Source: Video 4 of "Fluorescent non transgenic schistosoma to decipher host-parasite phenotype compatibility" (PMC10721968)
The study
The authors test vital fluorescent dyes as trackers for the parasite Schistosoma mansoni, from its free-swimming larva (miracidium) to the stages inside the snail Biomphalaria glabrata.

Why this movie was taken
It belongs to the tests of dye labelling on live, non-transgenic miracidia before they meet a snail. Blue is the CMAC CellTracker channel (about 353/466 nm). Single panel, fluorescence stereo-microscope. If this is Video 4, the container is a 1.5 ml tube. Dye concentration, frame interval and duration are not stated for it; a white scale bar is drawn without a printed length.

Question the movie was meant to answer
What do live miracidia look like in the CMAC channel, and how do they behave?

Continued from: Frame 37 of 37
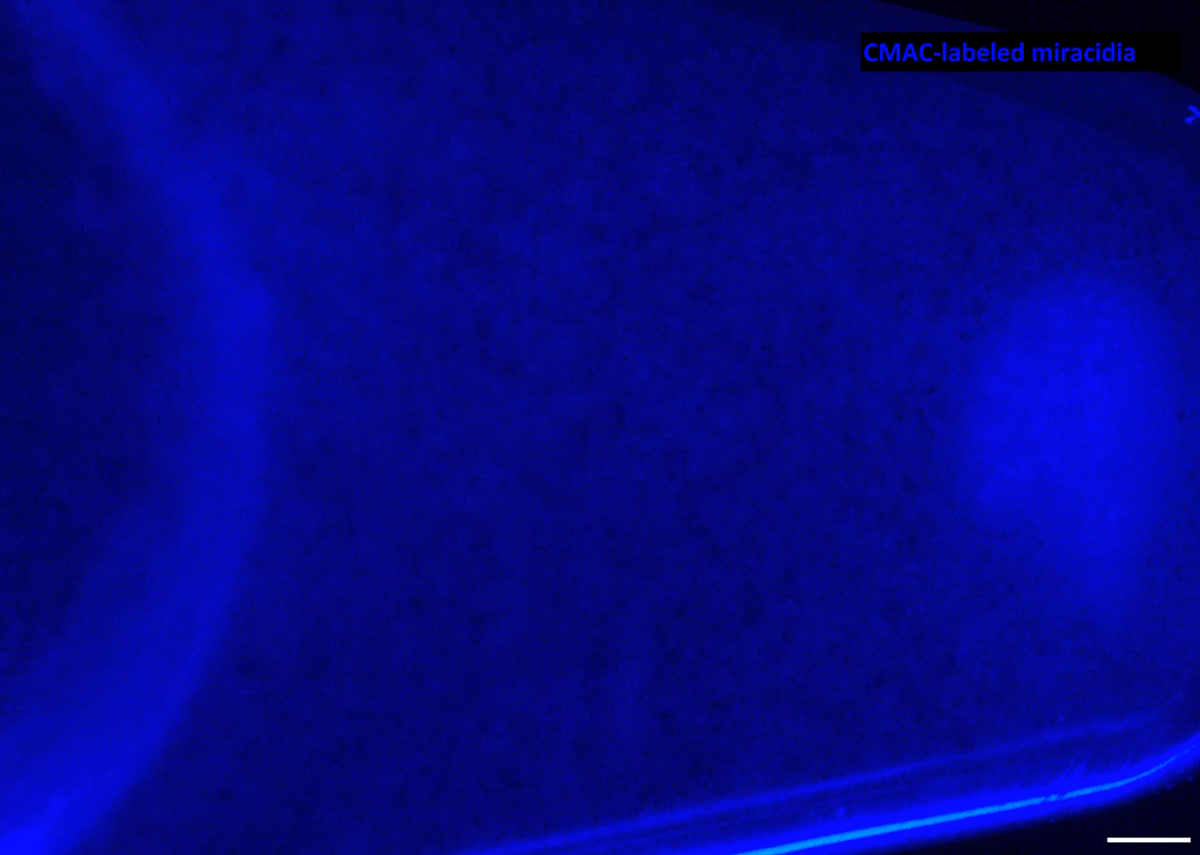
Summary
The *Schistosoma mansoni* miracidium swims with epidermal cilia, powered by internal stores, and dies if it has not entered a snail within about 12 hours (PMC11349301). CMAC enters its cells and binds thiols, mainly glutathione, so living larvae should retain signal without a transgene. That mechanism is known from other work; this movie does not resolve it within single larvae.

From frame 1 to 37 the liquid in the closed end of the tube glows and its coarse mottling keeps rearranging, two to four times as strongly as the plastic wall. From about frame 16 the fine grain of the two is nearly equal, so camera noise does not explain it; a dense crowd of moving, overlapping larvae probably does. A blurred spot near the rim in frames 11–16 and a bent streak in frames 33–34 are the best single candidates. The V lies over the plastic, outside the liquid, and keeps its distance from the outer wall while the whole tube or view drifts by about a third of the scale bar. It is almost certainly a mark or fibre on the tube. The rim patch looked pointed near frame 21 but released no body. Elapsed times are unknown because the frame interval is not given.

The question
The movie answers the question only in part. In the CMAC channel the miracidia appear as a glowing, restless suspension, with no outlines, internal anatomy or trackable paths. The turnover, clearest in frames 21–31, suggests that much of the crowd is moving, but it cannot separate ciliary swimming from stirring by currents, or dye inside larvae from dye in the water. The view, with tube walls, closed end and curved rim, fits exposure to CMAC in a 1.5 ml tube. Two of the authors' other recordings support this reading. A tube printed as CMFDA-labelled miracidia has the same layout, is packed with larva-shaped bodies, and its liquid changes strongly while its wall stays still. Another, printed as CMAC-labelled miracidia on a dark field, shows bright, separate larvae changing place from frame to frame. Individual uptake and survival remain undetermined here.

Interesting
First, the mottling could be used as a measure of the crowd's activity. If it comes from swimming, it should slow as larvae tire or are harmed by dye. Confidence is moderate. A tube of killed, labelled larvae and one of dye alone, filmed at a known frame rate, would show how much is swimming and how much is noise or currents.

Second, the broad glow near the closed end keeps its place and general form, and a similar glow sits at the tip of the CMFDA tube. Tube optics are the likelier cause, but settled larvae could collect at the tip in both. Gently resuspending the contents, or imaging a tube with dye and no larvae, would separate these.

Third, no gathering or dispersal of larvae is visible under fluorescence excitation. Light is known to influence miracidial swimming considerably (PMC3040701), and putative photoreceptor cells expressing opsins have been found in the larva (PMC11349301), so short-wavelength illumination might itself alter behaviour. Tracking rinsed, stained and unstained larvae under dim red light, then switching the excitation on, would separate an effect of light from an effect of dye.

